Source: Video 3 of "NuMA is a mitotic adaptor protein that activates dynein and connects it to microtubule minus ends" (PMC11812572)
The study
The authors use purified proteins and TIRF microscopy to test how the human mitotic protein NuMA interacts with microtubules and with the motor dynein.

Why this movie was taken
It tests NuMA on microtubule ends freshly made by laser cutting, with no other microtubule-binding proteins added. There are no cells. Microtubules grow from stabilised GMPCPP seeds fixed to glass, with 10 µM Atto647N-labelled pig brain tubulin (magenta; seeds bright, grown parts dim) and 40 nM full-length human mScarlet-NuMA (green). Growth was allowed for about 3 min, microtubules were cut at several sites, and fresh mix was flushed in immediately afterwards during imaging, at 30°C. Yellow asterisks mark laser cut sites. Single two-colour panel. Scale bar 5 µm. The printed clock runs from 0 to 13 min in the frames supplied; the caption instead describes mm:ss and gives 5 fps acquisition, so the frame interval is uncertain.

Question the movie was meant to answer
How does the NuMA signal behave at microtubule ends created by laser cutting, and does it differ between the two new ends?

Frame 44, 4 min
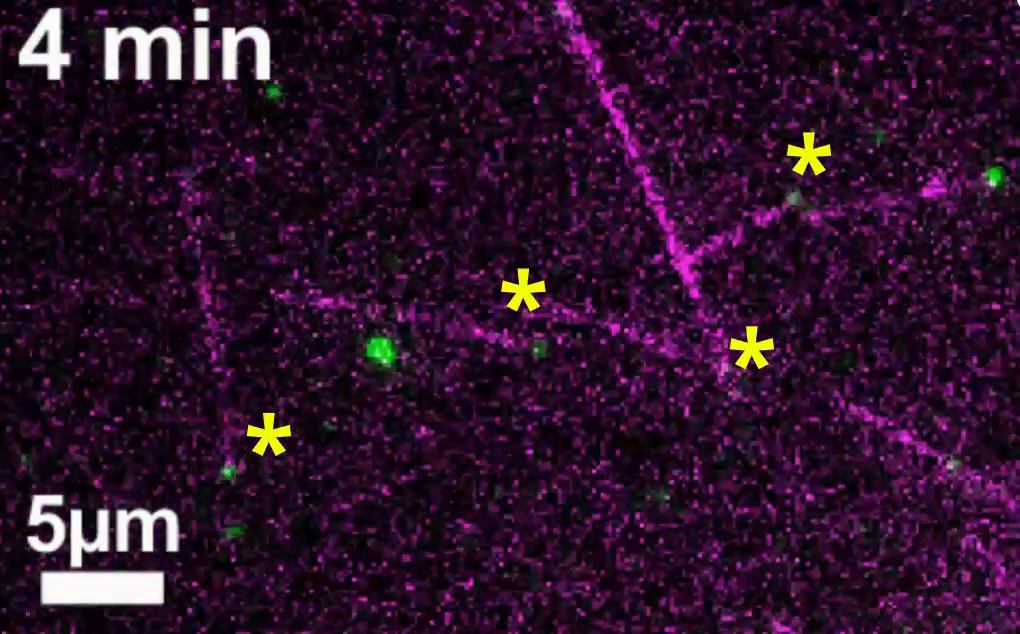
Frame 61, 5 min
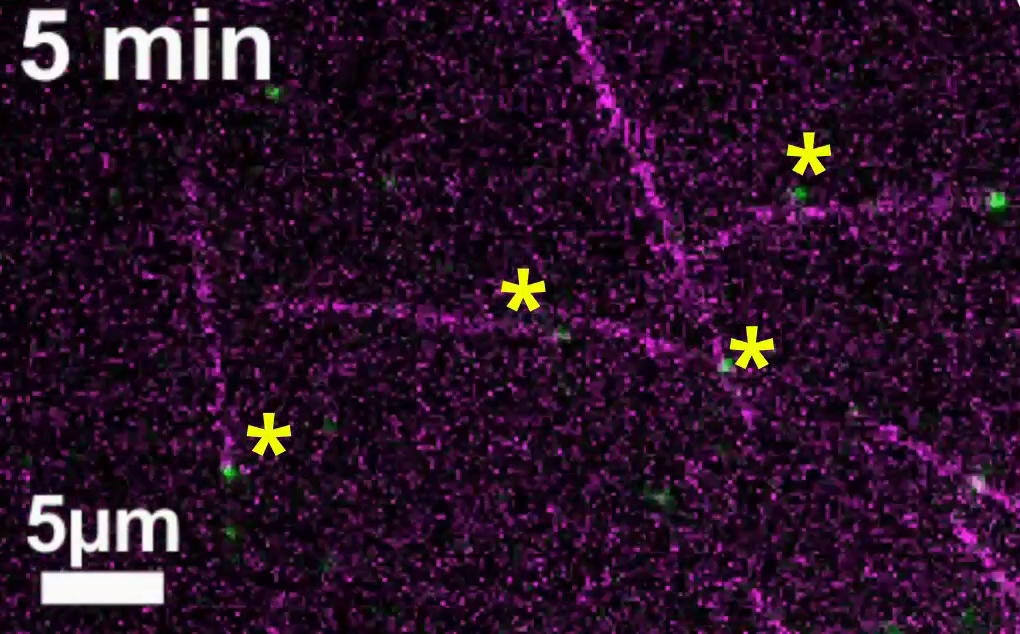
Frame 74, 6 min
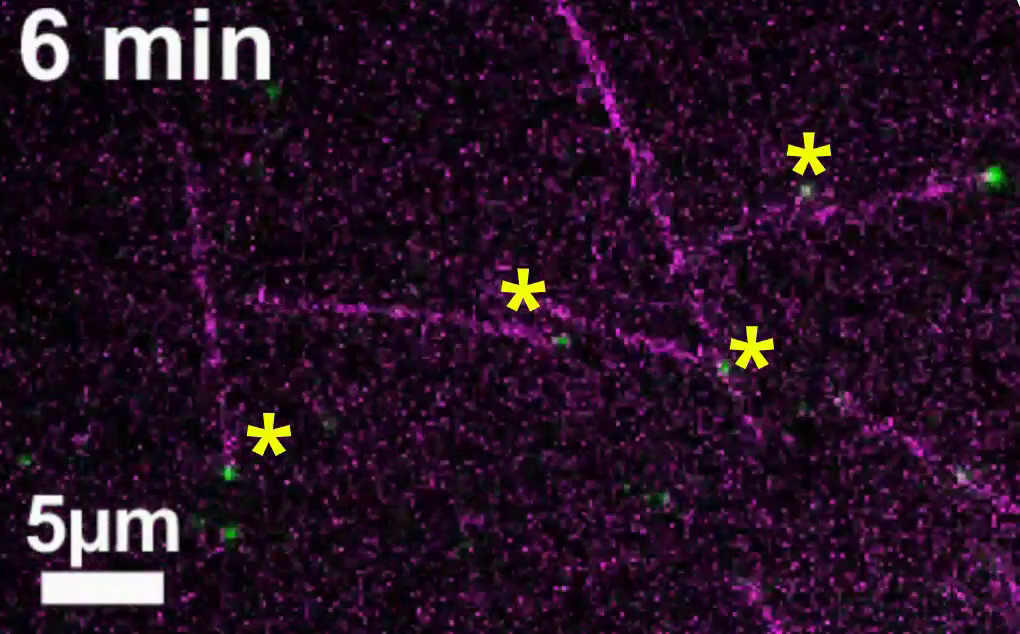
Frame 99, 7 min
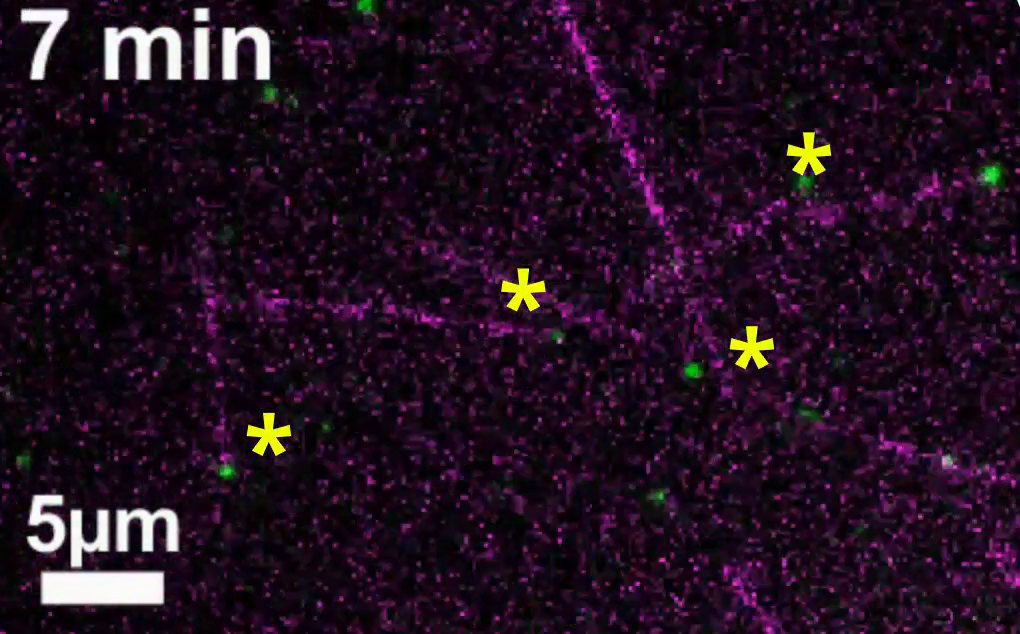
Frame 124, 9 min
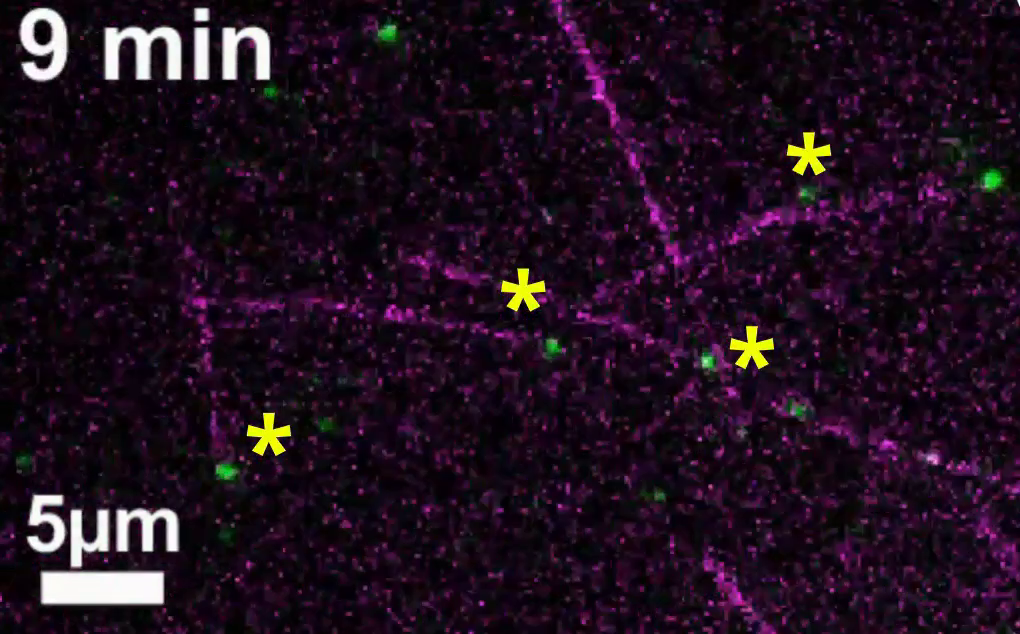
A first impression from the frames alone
NuMA-bearing end stays on a neighbouring microtubule, then shifts abruptly when that lattice recedes. From about frame 51 to 87 the NuMA spot stays on or beside the steep filament and hardly moves along the central fragment's axis. Between frames 87 and 92, as the steep extension fades back, it jumps roughly 1.4 µm toward the central fragment. It drifts partly back as the extension regrows. The notes used this only to decide which filament owns the spot. It could also mean that NuMA on a minus end grips the side of another microtubule and lets go when that lattice disassembles. That would be dynein-free cross-linking, relevant to pole focusing. Chance pivoting of a loose tip is the main alternative.

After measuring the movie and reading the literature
Cut microtubule held at a crossing, then slips
One loose, laser-cut microtubule piece carrying the protein NuMA on one end sat almost still where that end crossed another microtubule, then slid about 1.5 micrometres lengthwise within about 20 seconds, shortly after the other microtubule had shortened back towards the crossing, but this single event does not show that NuMA was doing the holding.

Two tests went against the proposed mechanism, so they come first. The lattice under the contact was not shown to be lost: in frames 91-94, with the spot gone, lattice is still detected just below the old contact. And when the neighbour regrew past the spot, the end was not held again. Controls without NuMA, or with bare ends, cannot be run from these files.

What is seen is one event in one fragment. After the cuts, the central piece has lost its seed-bearing part (inferred). NuMA appears at its right-hand minus end, where it crosses a steep neighbour. In 11 of 11 unique images (frames 51-76) the spot stays within 0.04-0.05 µm per axis on the neighbour's line. Between frames 86 and 91, probably about 20 s, it moves about 1.5 µm along the fragment. Two other spots moved 0.1 µm or less, so it is not stage drift, although the original top-right end jumped sideways by 0.67 µm in part of that time.

The fragment's other end moved the same way: its pooled position shifted 40 px (1.7 µm, including some growth) between frames 79-86 and 91-99, in five analysis settings. Sliding of the whole fragment is the best reading, though not perfectly rigid: at frame 89 the far tip had moved before most of the spot's step, and two images could not be measured.

The neighbour did shrink first: lattice beyond the crossing was gone by frame 81, two to four images before the jump. That timing, and the greater jitter of another apparently seedless end (0.16 against 0.064 µm), suit a partner-dependent hold. But the original top-right end, with no visible partner, had a similarly quiet period (0.050 µm, frames 99-121), although its apparent seed makes it a weaker comparison. The held end also stepped 0.57 µm at frame 151 with the neighbour intact.

The cause is untested. Methylcellulose, glass contact or mechanical trapping could hold the fragment; so could NuMA, since the authors suggest immobile NuMA-cluster crosslinks. The nearest opened study reports crosslinking by NuMA's C-terminal part but not by wild-type full-length protein. Fig. 7C displays the field before and after without comment. The other three movies, only sampled, offered no comparable geometry. Many released fragments crossing dynamic microtubules, with and without NuMA, would decide it.

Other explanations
1) NuMA on the minus end grips the neighbour and lets go as that lattice shrinks: about 17%. For: tight hold exactly at the crossing (1 of 1), upward movement during recession, release after recession, left-central end less still; the authors suggest NuMA clusters may form immobile crosslinks. Against: lattice near the contact after release, no re-capture on regrowth, similar quiet period at one end without a visible partner, no NuMA-free control, wild-type full-length NuMA did not bundle microtubules in another preparation.
2) Mechanical trapping by the crossing filament or depletion forces, no NuMA bond: part of the main explanation; predicts the same timing and cannot be separated from (1).
3) Pivoting or bending of a loose tip (first reader's alternative) as the main cause: about 10%. For: the lagging spot at frame 89 and sideways components. Against: the step is mostly axial and the far tip moved the same way.
4) Minus-end shortening by about 1.5 µm: under 5%. Against: apparent length was not reduced after the jump (259-268 px before; 259 at 91, 273-278 at 99-104). Some of the far-tip shift may be plus-end growth, so this is disfavoured, not excluded.
5) Stage drift or frame splicing: under 2%. Left and top-right spots moved 0.1 µm or less.
6) Hold exaggerated by the asterisk: small. At least 93% of the spot core visible in 49-76; positions at 84-86 affected.
7) A different NuMA spot replacing the first: about 3%. Frame 89 shows an intermediate position with similar amplitude.

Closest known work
Nearest opened: PMC11623564 (passages). Same: purified human NuMA, methylcellulose-held free microtubules, no dynein. C-terminal fragments bundle microtubules; phosphomimetic full-length NuMA occasionally bundles; wild-type full-length did not. Left as new: one image sequence of a NuMA-bearing cut end held at a crossing and released after the partner shortened; mechanism untested.
PMC11812572 (source, passages opened): proposes immobile NuMA-cluster crosslinks; does not describe this event.
PMC8047419 (review, passages opened): NuMA crosslinks two microtubules through C-terminal domains, citing Forth et al. 2014; that paper was not found by search and not read.
PMC8660824 (passages opened): NuMA droplets concentrate tubulin and sort asters; no single-end contacts in the passages.
PMC5706958 (passages opened): NuMA recruitment to ablated minus ends in cells; nothing on single-filament holding in the passages.
PMC10881172 (abstract only): minus ends linked to sides of other microtubules through branching; different mechanism.

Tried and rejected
Needed tests. (a) Lattice lost beneath the spot before the jump: run, came out against (lattice still near the contact). (b) Re-capture on regrowth: run, came out against. (c) Stillness of ends without a partner: run, mixed: left-central less still, original top-right end equally quiet in one period. (d) Movement of the other end: run, five settings with leave-one-out, for translation, with frame 89 not fitting rigid sliding. (e) Bare minus ends, NuMA-free or mutant control, repeated crossings: cannot be run with these files.
Rejected: stage drift, duplicate frames (only unique images used), asterisk occlusion before frame 79.
Discarded measurements: a local-contrast lattice test confounded by the central fragment and spot, replaced by fixed-line bands that do find the plainly visible extension in 59-71; far-tip fits at 66, 74, 94, 96 unreliable; earlier logistic fits put the tip at 444-459 in 59-84 with low amplitude; the four-image median difference of 3 µm was inflated by failed fits. The top-right cut end is not a clean control because the opposing piece regrows beside it; the lower-right spot was too unstable to track. Searches found no published minus-end-to-side hold.

